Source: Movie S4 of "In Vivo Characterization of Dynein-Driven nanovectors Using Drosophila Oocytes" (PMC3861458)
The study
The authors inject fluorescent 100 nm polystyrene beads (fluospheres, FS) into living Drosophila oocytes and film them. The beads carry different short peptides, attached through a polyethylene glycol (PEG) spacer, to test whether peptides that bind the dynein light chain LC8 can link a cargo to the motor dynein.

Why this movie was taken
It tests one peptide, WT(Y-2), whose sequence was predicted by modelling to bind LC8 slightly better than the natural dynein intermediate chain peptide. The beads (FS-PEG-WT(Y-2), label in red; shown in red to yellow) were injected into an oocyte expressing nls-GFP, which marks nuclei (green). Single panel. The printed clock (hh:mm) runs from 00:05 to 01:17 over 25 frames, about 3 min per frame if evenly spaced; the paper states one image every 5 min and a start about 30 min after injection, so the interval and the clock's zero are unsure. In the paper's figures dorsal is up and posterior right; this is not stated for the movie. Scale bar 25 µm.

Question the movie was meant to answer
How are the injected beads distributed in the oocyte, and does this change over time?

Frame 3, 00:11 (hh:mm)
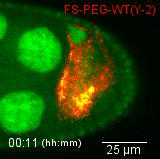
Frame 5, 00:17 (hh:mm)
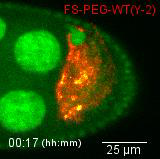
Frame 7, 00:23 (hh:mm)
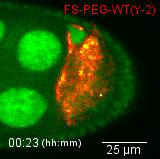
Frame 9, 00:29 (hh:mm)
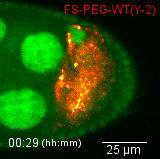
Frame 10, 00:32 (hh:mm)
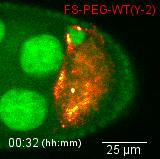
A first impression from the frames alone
Beads build up on only the anterior and cortical sides of the oocyte nucleus, while the free pool moves independently. Seen: a thin line by the nucleus at 00:11 becomes a dense wedge and cap. They keep growing while the free pool sweeps toward the nucleus (00:23) and away again (00:29-00:38). The posterior face was bathed by the dense mass at 00:23, yet it never keeps a layer. The nuclear envelope is therefore not generally sticky; the trap lies in the narrow spaces between nucleus and cortex. Established: microtubule minus ends are enriched in the anterior and lateral cortex, and LC8 has partners besides dynein, including the anterior protein Swallow. Inference: the beads may be delivered by dynein, or they may diffuse or stream until they dock on an LC8-containing cortical scaffold. The movie cannot tell these apart.

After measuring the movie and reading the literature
Peptide-coated beads pile up beside egg nucleus
Beads carrying a peptide that binds a dynein light chain collect along the front and outer edges of a fly egg cell, including where those edges adjoin the nucleus, and far less on the nucleus's inner and rear faces; this is the motor-dependent build-up the source paper already reports.

What could not be tested comes first. No movie here films peptide-free beads beside the nucleus, the S6 and S7 inhibitor movies were not opened, and retention and out-of-plane coating remain unexamined for this oocyte.

The oocyte nucleus lies in the dorsal-anterior corner, close to two stretches of cortex. WT(Y-2) beads gather between it and that cortex. The anterior wedge rises from 45 to 216 and the cap from 30 to 208 in an approximate bead signal. The inner side, flooded at frames 6-7 (217, 276), empties to 69. Near the envelope the anterior sector goes from 51 to 246, the posterior only from 48 to 77. That small posterior rise means 'much less', not 'none'.

The anterior-over-posterior pattern holds in 2 of 2 live oocytes with a marked nucleus and LC8-binding beads. In S2 the anterior face goes from 47 to 171 while the posterior stays at 18-42. The cap holds in only one: S2's dorsal sector falls. S3 has an anterior deposit but no nuclear marker. In S5, mutant-peptide beads leave no deposit beside the nucleus when it comes into plane, though few beads are near.

The reader's picture needs two corrections. The trap is not confined to nucleus-cortex gaps: the anterior edge below the nucleus doubles and a dorsal-posterior strip appears. And independence from the free pool is unproven: wedge growth correlates at -0.33 and cap growth at +0.31 with nearby beads, within chance for so few frames. One measurement went against the reading: a simple red edge ratio shows no enrichment in the main movie (0.90-1.16) and fails to separate S3 from one S1 time point; saturation and the dense pool spoil it.

The cause is not visible in this movie. The paper supplies it: localization falls from 89.5% of oocytes to 22.7% with colcemid and 23.7% in Dhc mutants, anti-Dhc blocks it, a matching peptide competes it away, and beads overlap a minus-end marker. Delivery by dynein is well supported; what holds the beads is untested.

The build-up is the paper's main result. Its Fig 3d shows wedge, dorsal line and bare rear face, Fig 5c one-sided aggregates. It does not describe the bare face or plot a time course. Transport plus trapping at this corner is proposed for gurken mRNA, and transport plus anchoring for bicoid.

What is left is a refinement: 'perinuclear' here seems to mean mainly cortical beside the nucleus. It is mildly notable because microtubule nucleation and Mud lie on the posterior envelope during migration. Two oocytes in single planes cannot carry more than that.

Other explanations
1. Diffusion or streaming, then docking on an LC8-containing cortical scaffold such as Swallow: about 10% as main cause, likelier as the retention step. For: no clear dependence on nearby free beads. Against: dynein and microtubule requirement, directed runs; swallow is needed for bicoid only from stage 10b.
2. Mechanical trapping of any bead in narrow gaps: about 3%. For: in S3 plain OMe beads also gather near the anterior deposit (rough green-excess ratio 1.08 to 3.48). Against: open anterior edge and dorsal cortex fill too; OMe localizes in 3.4% of oocytes; S5 shows none beside the nucleus.
3. Display, drift or focus artefact: about 2%. Against: checks.
4. Rear face coated out of plane: not excluded for this oocyte. S10 shows small dots around the nucleus besides the large one-sided aggregates.

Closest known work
Nearest: PMC3861458 (source, opened in full): same build-up, controls and cause; what is left is a face-by-face measurement and a time course. 
PMC2980492 (Lan 2010, opened at passages): gurken mRNA, repeated anterior transport plus trapping around the nucleus at the same corner; different cargo, needs a separate trapping signal. 
PMC5125753 (Trovisco 2016, opened at passages): bicoid mRNA, 110-120 nm particles, random dynein transport plus anchoring; cites static dynein anchoring gurken at the dorsal-anterior corner. 
PMC5414183 (Tissot 2017, opened at passages): Mud and microtubule nucleation enriched on the posterior nuclear hemisphere during migration; earlier stage, no cargo. 
PMC4943857 (Patronin/Shot, abstract only): minus ends anchored at the oocyte cortex.

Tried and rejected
Independence of growth from the free pool: raw r = 0.03; smoothed, wedge r = -0.33, cap +0.31, sum 0.15 within a circular-shift range of -0.45 to 0.31. No relation found, but 25 frames cannot exclude one, so the earlier wording is withdrawn to 'no clear dependence'.
Red edge/interior ratio: 0.90-1.16 in the main movie, against the reading but uninformative through saturation; S2 4.28-9.01, S3 1.3-1.95, S1 1.0-2.45, S5 0.76-1.38. S1's late 2.45 exceeds S3's, so this ratio alone does not separate peptide from control beads.
Claim that S3 shows beads on the anterior side of the nucleus: withdrawn, nucleus unmarked. Cap as a general feature: not seen in S2. S2 nuclear masks are ragged late.
Nucleus-only trap rejected. Drift, duplicates, brightness rejected.

